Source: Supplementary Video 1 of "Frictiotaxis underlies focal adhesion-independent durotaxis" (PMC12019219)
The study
The authors place a non-adherent subline of Walker 256 carcinosarcoma cells, known to move without focal adhesions, in preformed agarose microchannels closed by a PLL-g-PEG-coated glass coverslip. Agarose concentration sets the wall stiffness. They ask how such cells respond to the mechanical properties of the surrounding channel.

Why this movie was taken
It is a test of the channel assay itself. One Walker cell is in a 10 µm wide channel of 1% agarose with fluorescent beads cast into the gel. The focal plane is at the top interface between the cell and the agarose wall. Bright cyan spots are beads, which serve as position markers for the gel; no fluorescent label on the cell is stated. The methods note that beads are not always stably held in 1% agarose and may wash out. Single panel; printed clock 0 to 580 s in the frames supplied (stated length 620 s), about 10 s per frame judging from the frame count. The printed scale bar is 5 µm (the file description says 10 µm).

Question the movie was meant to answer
Does a cell moving along the channel deform the agarose wall, as judged by the positions of the beads?

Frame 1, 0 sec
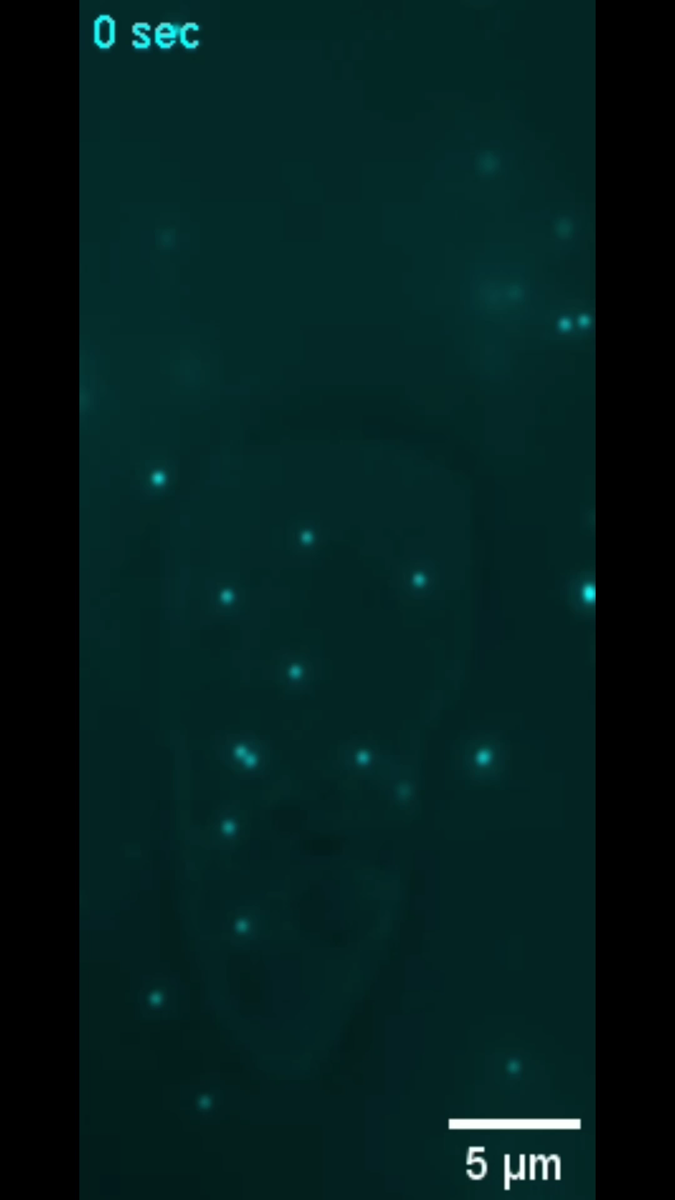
A Walker carcinosarcoma cell fills this narrow channel, pressed between agarose and a coverslip whose PLL-g-PEG coating discourages attachment. Earlier work on this subline showed that it moves without focal adhesions: myosin contracts the actin cortex, the cortex flows rearward, and nonspecific friction with the walls turns that flow into forward motion. The tractions measured in such cells were far weaker than those of adherent cells, but a confined cell also pushes outward through its internal pressure. Whether either load can deform soft 1% agarose is the question here. Beads held in the gel should shift if the wall yields and stay put if it does not, although a loose bead could move without any wall strain.

At the start, the cell is elongated and polarised, about 24 µm long by the printed bar, with a broad, blunt end that spans the channel and a tapered opposite end. The blunt end is probably the front, but one frame cannot show direction. About ten beads, mostly sharp, overlie the cell body, consistent with their lying in the roof it contacts, and others sit in the gel beside it as references. Their present positions are only a baseline: with the cell already beneath them, the unloaded shape of the wall is unknown.

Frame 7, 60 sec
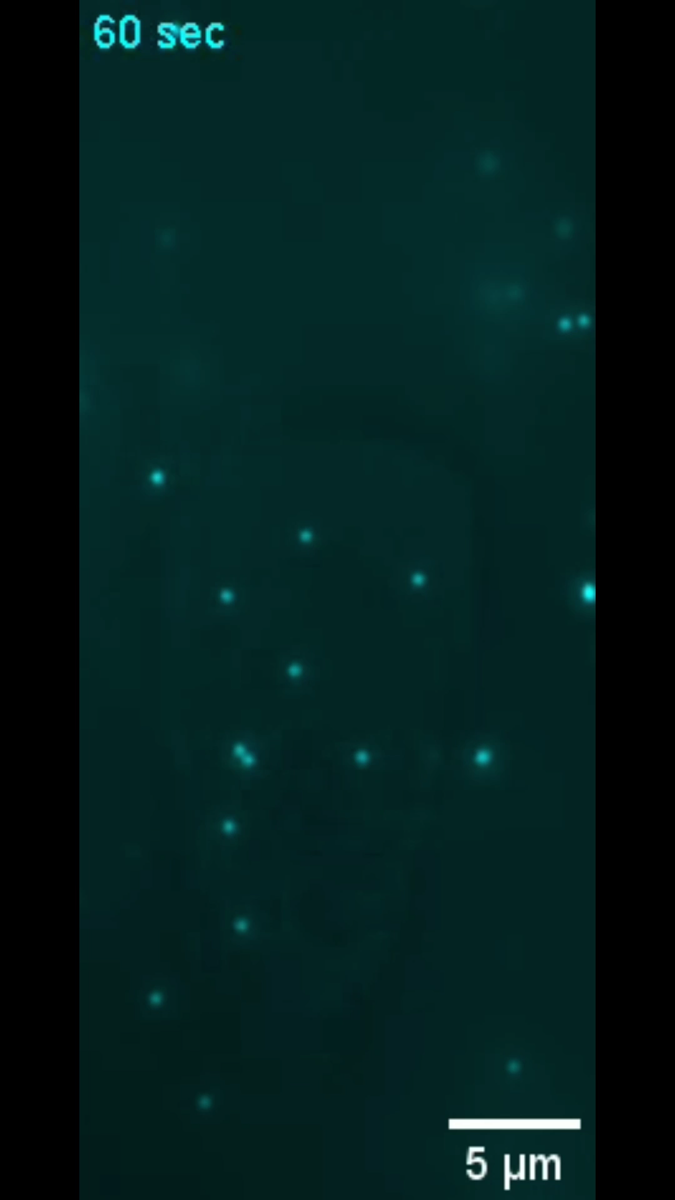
The agarose roof shows no resolvable strain while the cell presses against it. The sharp beads over the cell keep their spacing, and their shifts of 0.1 µm or less are shared by beads in the gel beside it, so they fit whole-field drift. Any gel displacement from cortical friction or cell pressure therefore stays below what these beads can show in one minute, though a deformation already present at the start would be missed.

The cell is probably already moving toward its blunt end. The tapered end draws in by nearly 2 µm, in successive steps, as the rim around it is erased from behind. Whether the blunt end gains as much cannot be read: its old outline lingers because video compression redraws so faint an edge only in patches. Retraction of the rear would fit myosin contraction there, but no label reports myosin.

One blurred bead at the cell's flank slides about 1.8 µm outward and toward the blunt end while fading. Because its neighbours stay put, it is probably loose. It sat where the flank slopes inward to the tapered end, and its forward component, about 1.4 µm, is close to the rear's advance, so the cell surface may be carrying it; fluid beside the cell is the alternative.

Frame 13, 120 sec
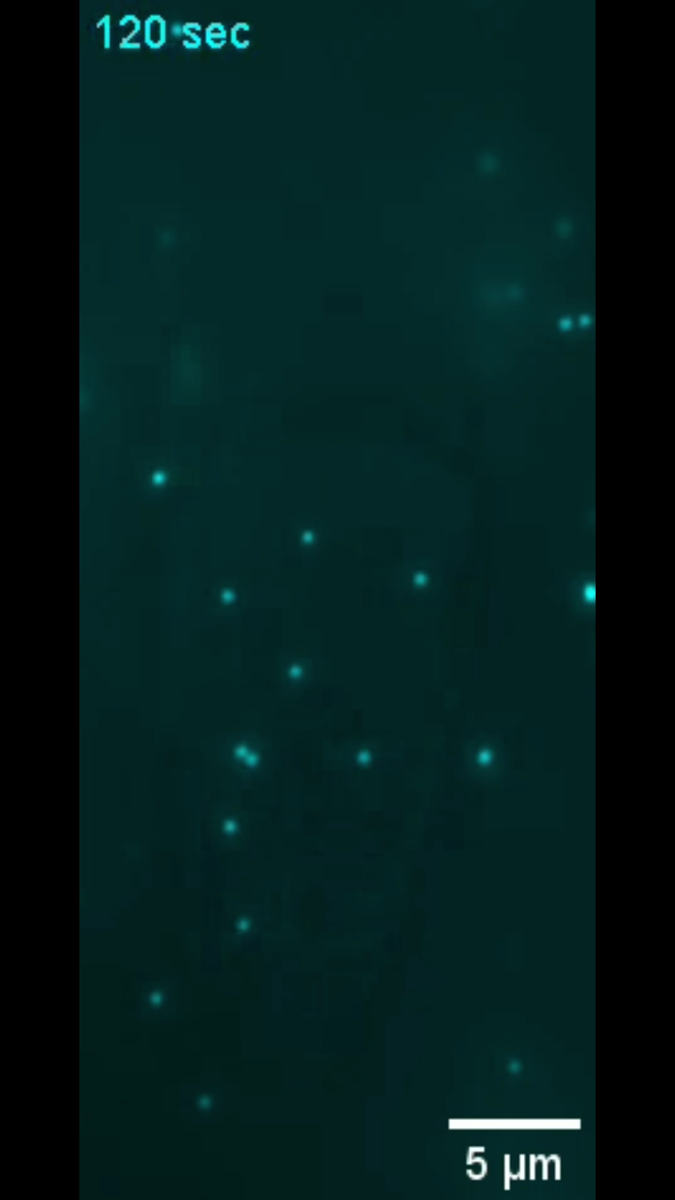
The cell keeps advancing toward its blunt end, and the agarose roof holds its shape over it. The rear rim is withdrawn by about another 2 µm in this minute. Ahead of the cell, a small dark patch like the shaded margin that borders the blunt end now appears nearly 5 µm beyond the original margin, probably because the front has moved up behind it. The blunt outline still visible at its starting place is then mostly a leftover of video compression, not a stationary front.

The sharp beads above the cell body shift together by about 0.1 µm or less, and beads in the gel beside it move similarly, so stage or gel drift explains this better than local strain. A cortex dragging on the wall should displace the beads it touches relative to those distant references, and none is resolved. The two touching beads change their relative angle slightly, but this wavers from frame to frame and is not a directed pull.

The blurred flank bead is no longer visible, consistent with a loose bead leaving focus. A diffuse glow that lay ahead of the cell gains a compact brighter part. A loose bead in the fluid is possible, but so is the cell's own leading shoulder arriving beside an out-of-focus bead.

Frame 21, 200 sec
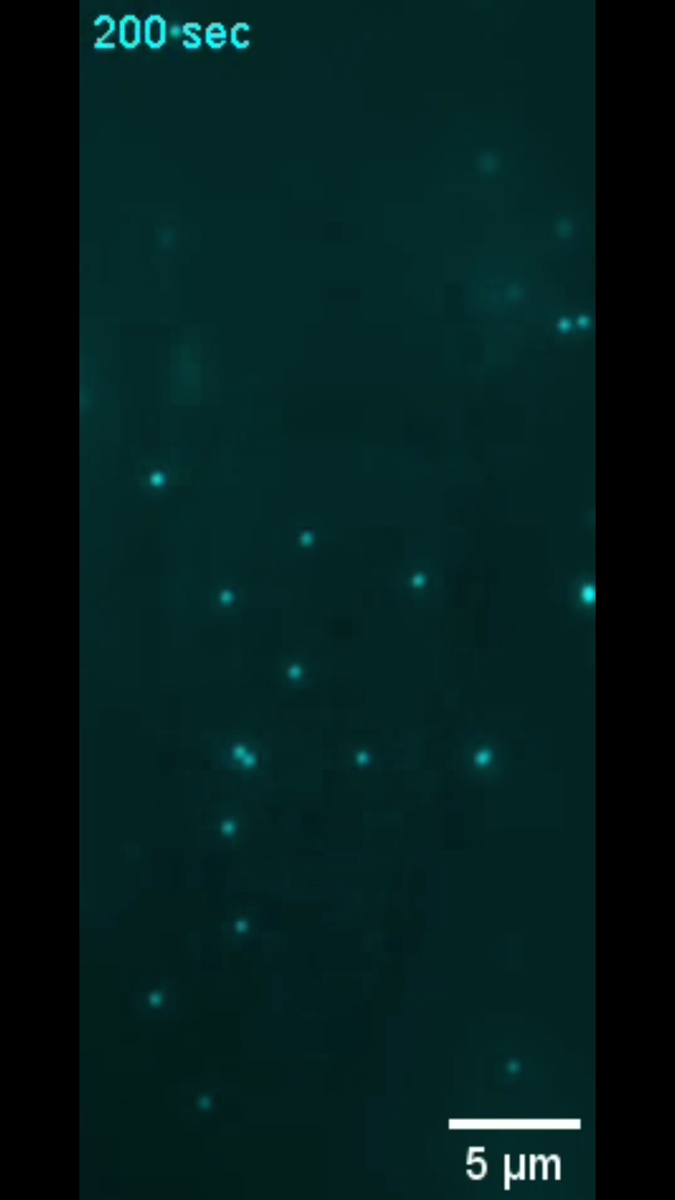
The cell's rear and front margins both move on by roughly 2 to 3 µm in these 80 s, so the beads now test a wall under a moving cell. The tapered rear is withdrawn step by step, and the dark margin that precedes the blunt end reappears farther along the channel, first on one flank and then nearer the midline. Both edges are faint, and the outline between them is largely lost to compression, but both change in the same direction and at similar speed. Translation of the whole cell explains that better than shrinkage from the rear.

The agarose roof again shows no resolvable local strain. The beads above the cell body at the start and those in the gel beyond it shift together by only about 0.05 to 0.1 µm, largely in the last step. Drift of the whole field explains that better than a dragging cortex or an outward push from cell pressure, since either should displace the beads nearest the cell relative to the distant ones. The touching pair also returns to its starting orientation, so its earlier wavering was probably not a response to load.

The glow near the channel edge stays in place, which argues against a bead drifting freely in the fluid; an out-of-focus bead held in the gel is more likely.

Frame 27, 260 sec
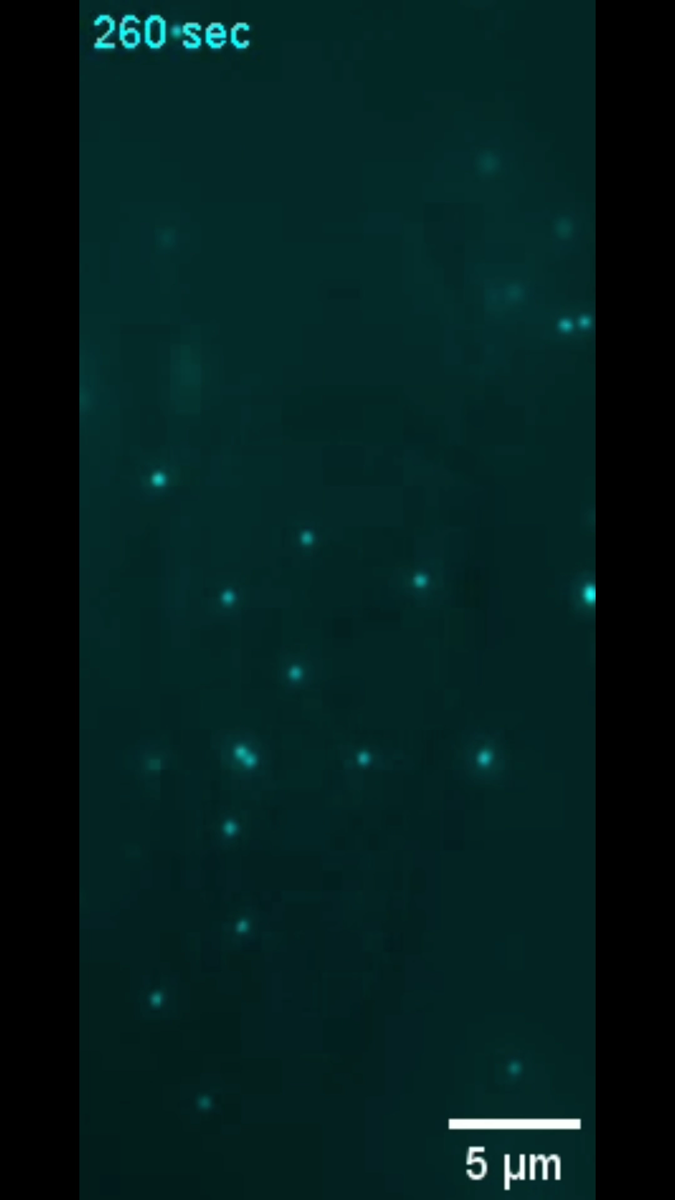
The cell advances by roughly another 2 µm while the roof above it stays still. The dark margin ahead of the blunt end has moved to about 9.5 µm beyond its place at 0 s, and the tapered rear has been drawn up by about 8 µm since then. Both ends therefore travel at about 2 µm per minute, and the cell keeps its length. Nearly equal travel at the two ends fits steady cortical flow slipping on the walls better than alternating extension and retraction, though nothing here labels the cortex.

The beads that lay over the cell body at the start and the reference beads farther away shift the same way by about 0.05 µm, and the spacing within the group, including the touching pair, is preserved. Drift of the whole field again accounts for this. Any drag from the cortex or push from cell pressure remains below what these beads can resolve in this plane.

One faint, blurred spot is new, about 3.5 µm to the side of the touching pair and seen only at the end of the interval. It lies by the channel margin beside the tapering rear, where fluid probably fills the gap between cell and wall. Its sudden arrival while every neighbouring bead holds position suggests a loose bead coming into focus. A single weak appearance cannot settle that.

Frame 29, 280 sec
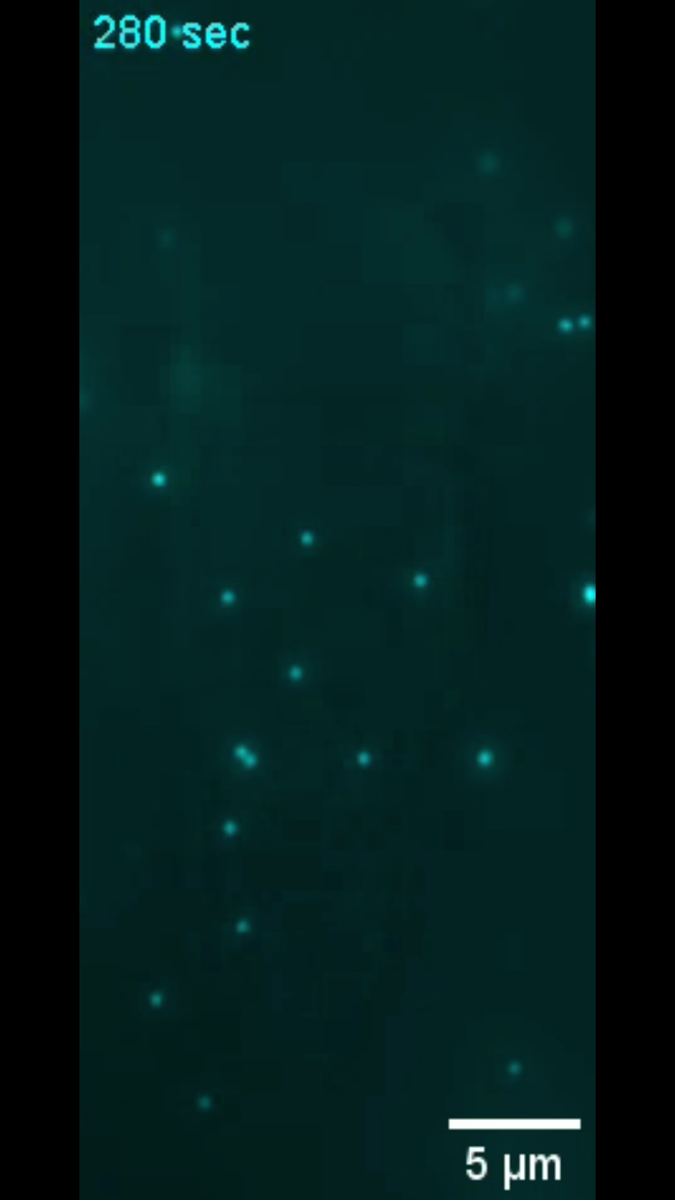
The cell's front now becomes visible again, about 10.5 µm ahead of where the blunt end began. A bright rim and one rounded shoulder appear just behind the place that the dark margin had reached by 240 s, and the tapered rear is drawn up by about another 1 µm. The blunt end is therefore the leading end, and the cell has travelled about 10 µm under this roof in 280 s. The rim is pieced together from faint patches, so its position is good to perhaps 1 µm.

The agarose roof did not change measurably over these 20 s. The sharp beads, both those that lay over the cell at the start and the distant references, stay within about 0.05 µm of their previous positions, and the touching pair keeps its spacing and angle. Cortical drag or outward pressure from the advancing cell produces no local strain that these beads can resolve.

The faint spot that appeared beside the touching pair at 260 s has already gone, while its neighbours have not moved. That strengthens the reading of a loose bead passing briefly through focus: a small bead free in fluid would diffuse out of the focal plane quickly, whereas one held in the gel should have remained. Nothing identifies it as the bead lost earlier.

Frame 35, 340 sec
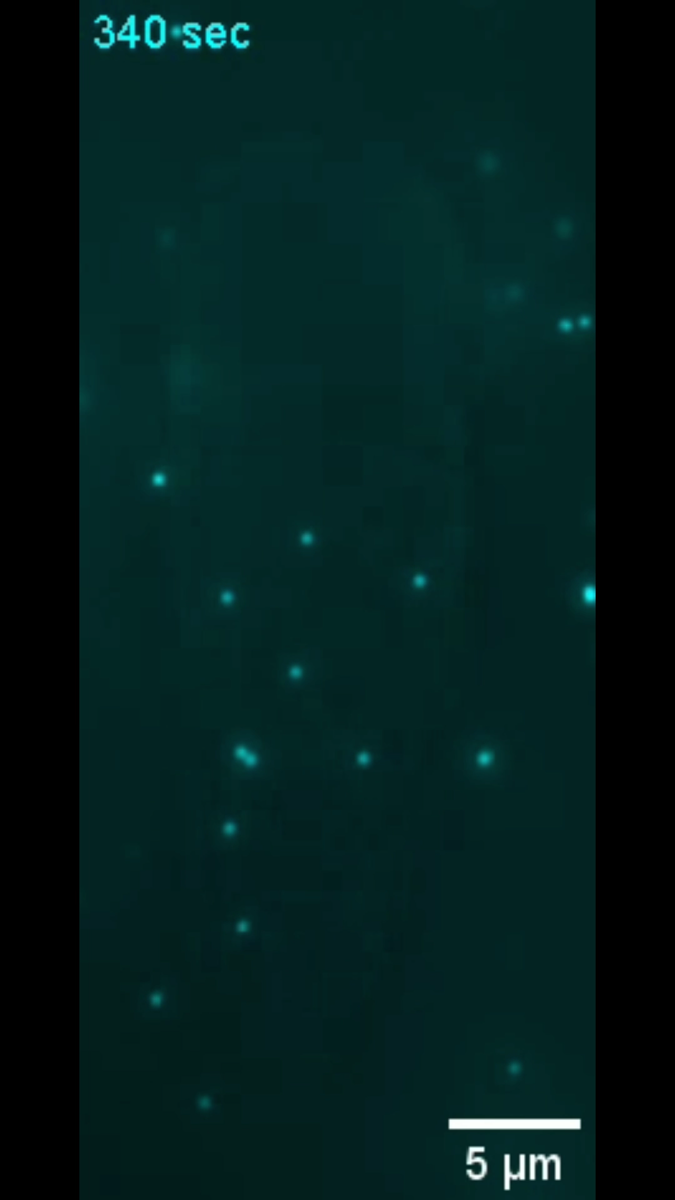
The cell's rounded front fills in across the channel, about 11.5 µm beyond where it began. The tapered rear has been drawn up by about 11 µm over the same 340 s. The matching distances make this a translation of the whole cell at about 2 µm per minute, led by the blunt end as I guessed at the start; its length is still about 25 µm. Within this minute the rear advances by about 2 µm and the front rim by perhaps 1 µm, a difference too small to interpret at this contrast. The glow that once lay ahead of the cell is now beside it, roughly 9 µm behind the front.

The beads that lay over the cell at the start, including the touching pair, stay within about 0.05 µm of their earlier positions, as do the distant references. The cell has slid past them by more than 40% of its own length, so whatever friction moves it forward leaves no resolvable displacement in this plane. The beads first covered by the tapered end have by now been passed by the rear, and they show no recoil as it leaves. Few sharp beads lie near the front, so local bulging there is poorly tested.

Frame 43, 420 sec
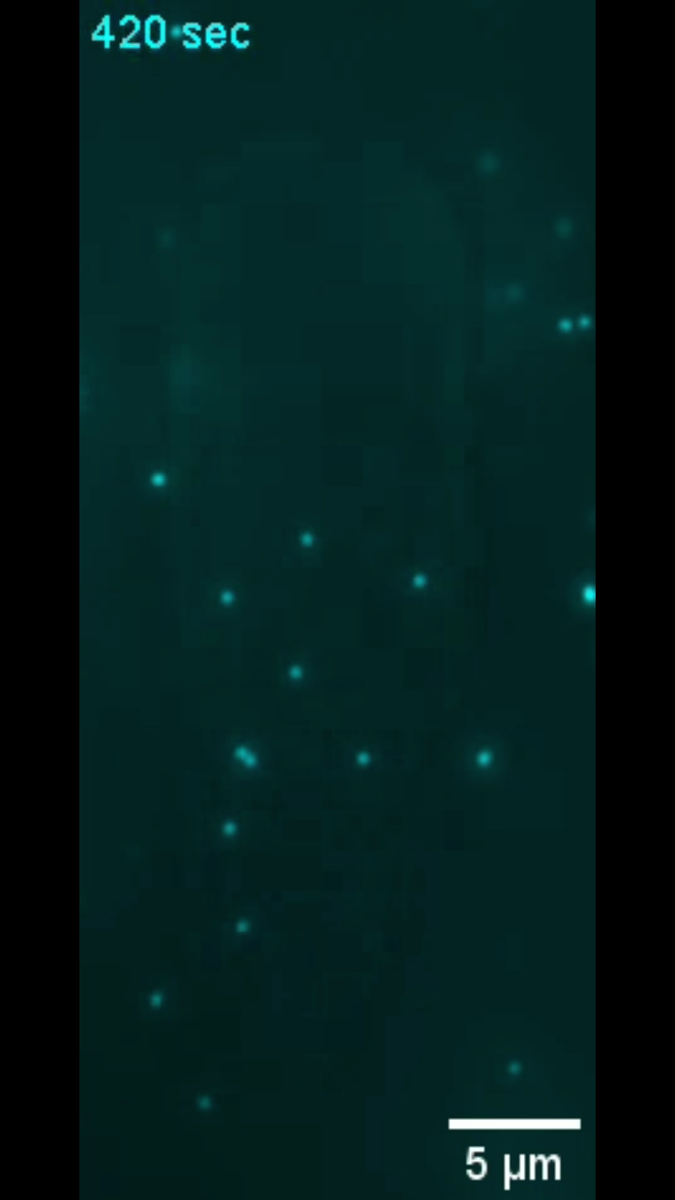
The agarose roof does not change measurably over these 80 s. Every sharp bead, whether it lay over the cell at the start or sits in the gel beside the channel, stays within about 0.05 µm of its previous position, and the touching pair keeps its spacing. Any rearward drag from the flowing cortex, or outward push from cell pressure, still causes no resolvable displacement in this plane. Because this stillness has lasted for minutes, while the cell slid by more than 10 µm, a slow, progressive yielding of the gel under these beads also looks unlikely.

The cell's motion can no longer be followed. The rounded front stays where it was at 340 s, and the rear leaves no clear further step, so the cell may have slowed or paused; other Walker cells in the same kind of channel do pause and reverse. One flank dims behind the front at about 380 s, which hints that something in the cell or its margin still shifts. But the compressed image hardly redraws so faint an outline, so a fixed contour is weak evidence for a stop. It does not undo the earlier advance, which was read from both ends of the cell.

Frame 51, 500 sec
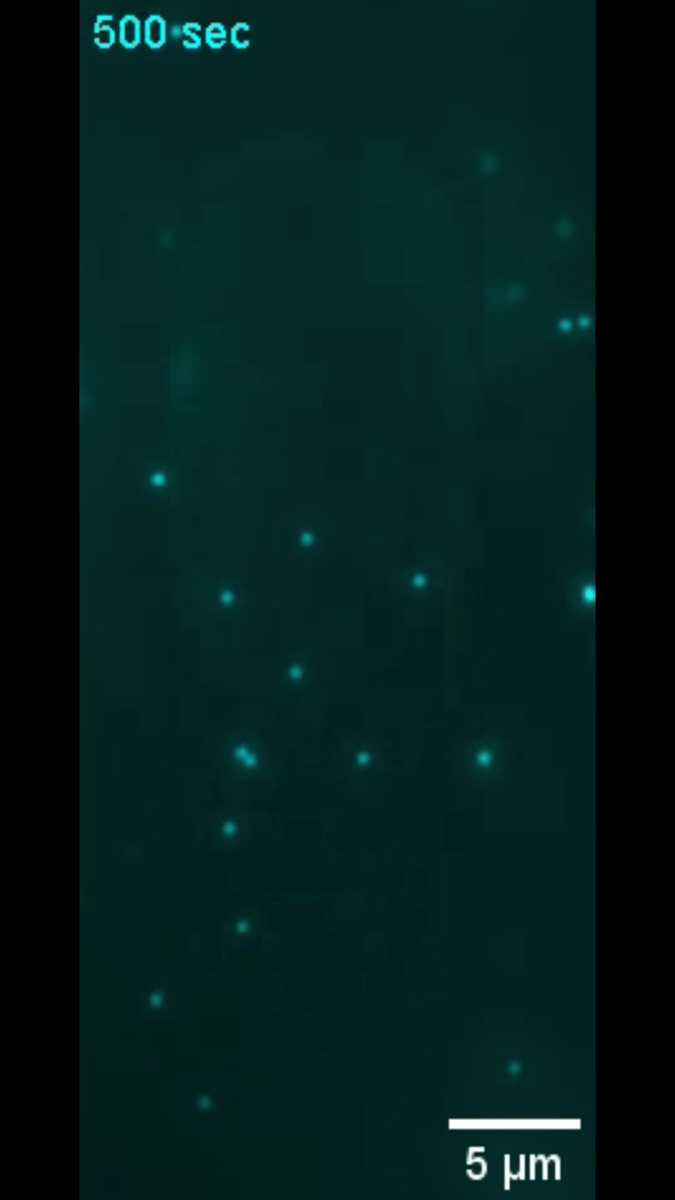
The agarose roof again shows no measurable change. Over these 80 s the beads that lay over the cell at the start, including the touching pair, and the reference beads in the gel all stay within about 0.05 µm, with no directed shift in either group.

This stillness also bears on preexisting strain, which I could not exclude at the start. Agarose is largely elastic at small strains, so a roof stretched sideways by the cell should relax as the cell leaves, carrying its beads back. The rear had already passed the beads that lay over the tapered end by 340 s, and their positions relative to the distant references now match those at the start to about 0.02 µm. That argues against a hidden in-plane deformation there. The limit is contact: the tapered end may press on the roof less firmly than the broad body does, and the beads under the body have not clearly been uncovered.

The front contour has kept the same place since 340 s. A cell still moving at its earlier speed would have gone about 5 µm farther, so it has either slowed or advanced without the faint outline being redrawn. These frames cannot separate the two.

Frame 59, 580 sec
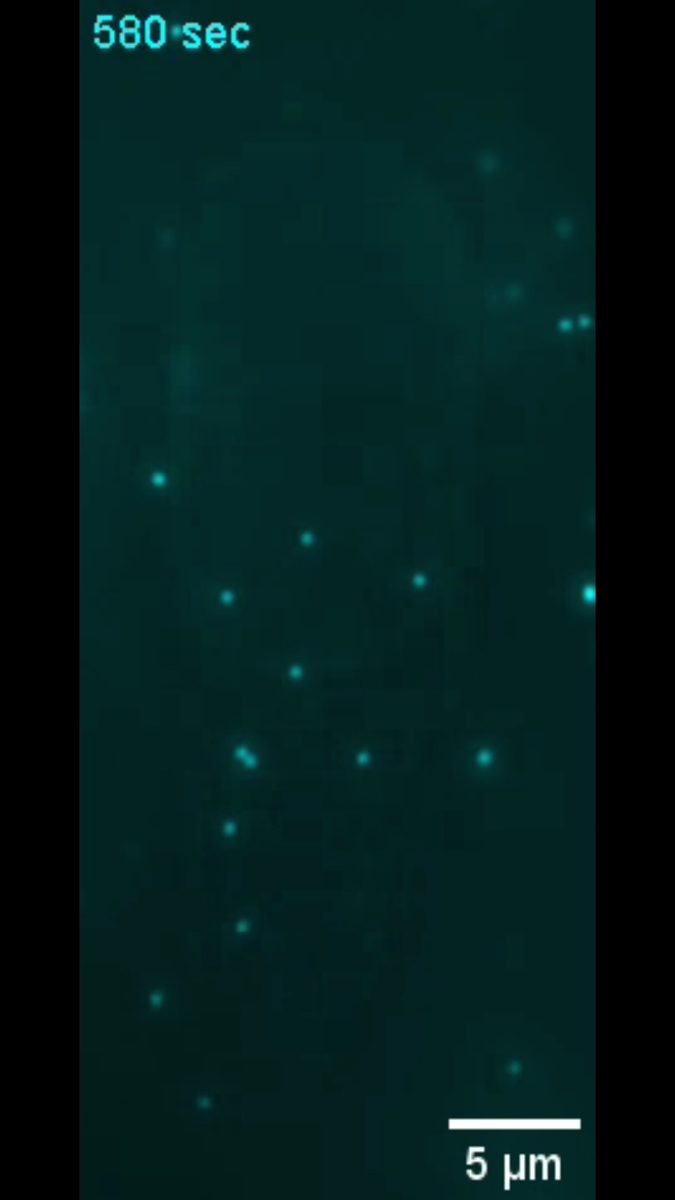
The agarose roof ends this interval as it began it: over these 80 s, both the beads that lay over the cell at the start and the reference beads hold position within about 0.05 µm, and the touching pair keeps its spacing and angle.

This fits the expected size of the loads. In other work, the largest tractions of focal-adhesion-free Walker cells in channels were in the range of pascals (PMC9614430), while 1% agarose has been measured at about 1 kPa (PMC7151603). Over a cell some 10 µm wide, such drag should shift the wall by roughly 10 nm at most, below what these beads can show. Cell pressure could be much larger, but it would push this roof mainly along the viewing axis. The beads also stay about equally sharp, which argues against a large new lift, though not a small one.

The front contour remains fixed, with only a faint change just ahead of it at the end, too weak to call renewed advance. The movie thus shows a wall that does not measurably deform sideways while the cell slides about 11 µm beneath it in the first 340 s; what the cell does after that is unresolved.

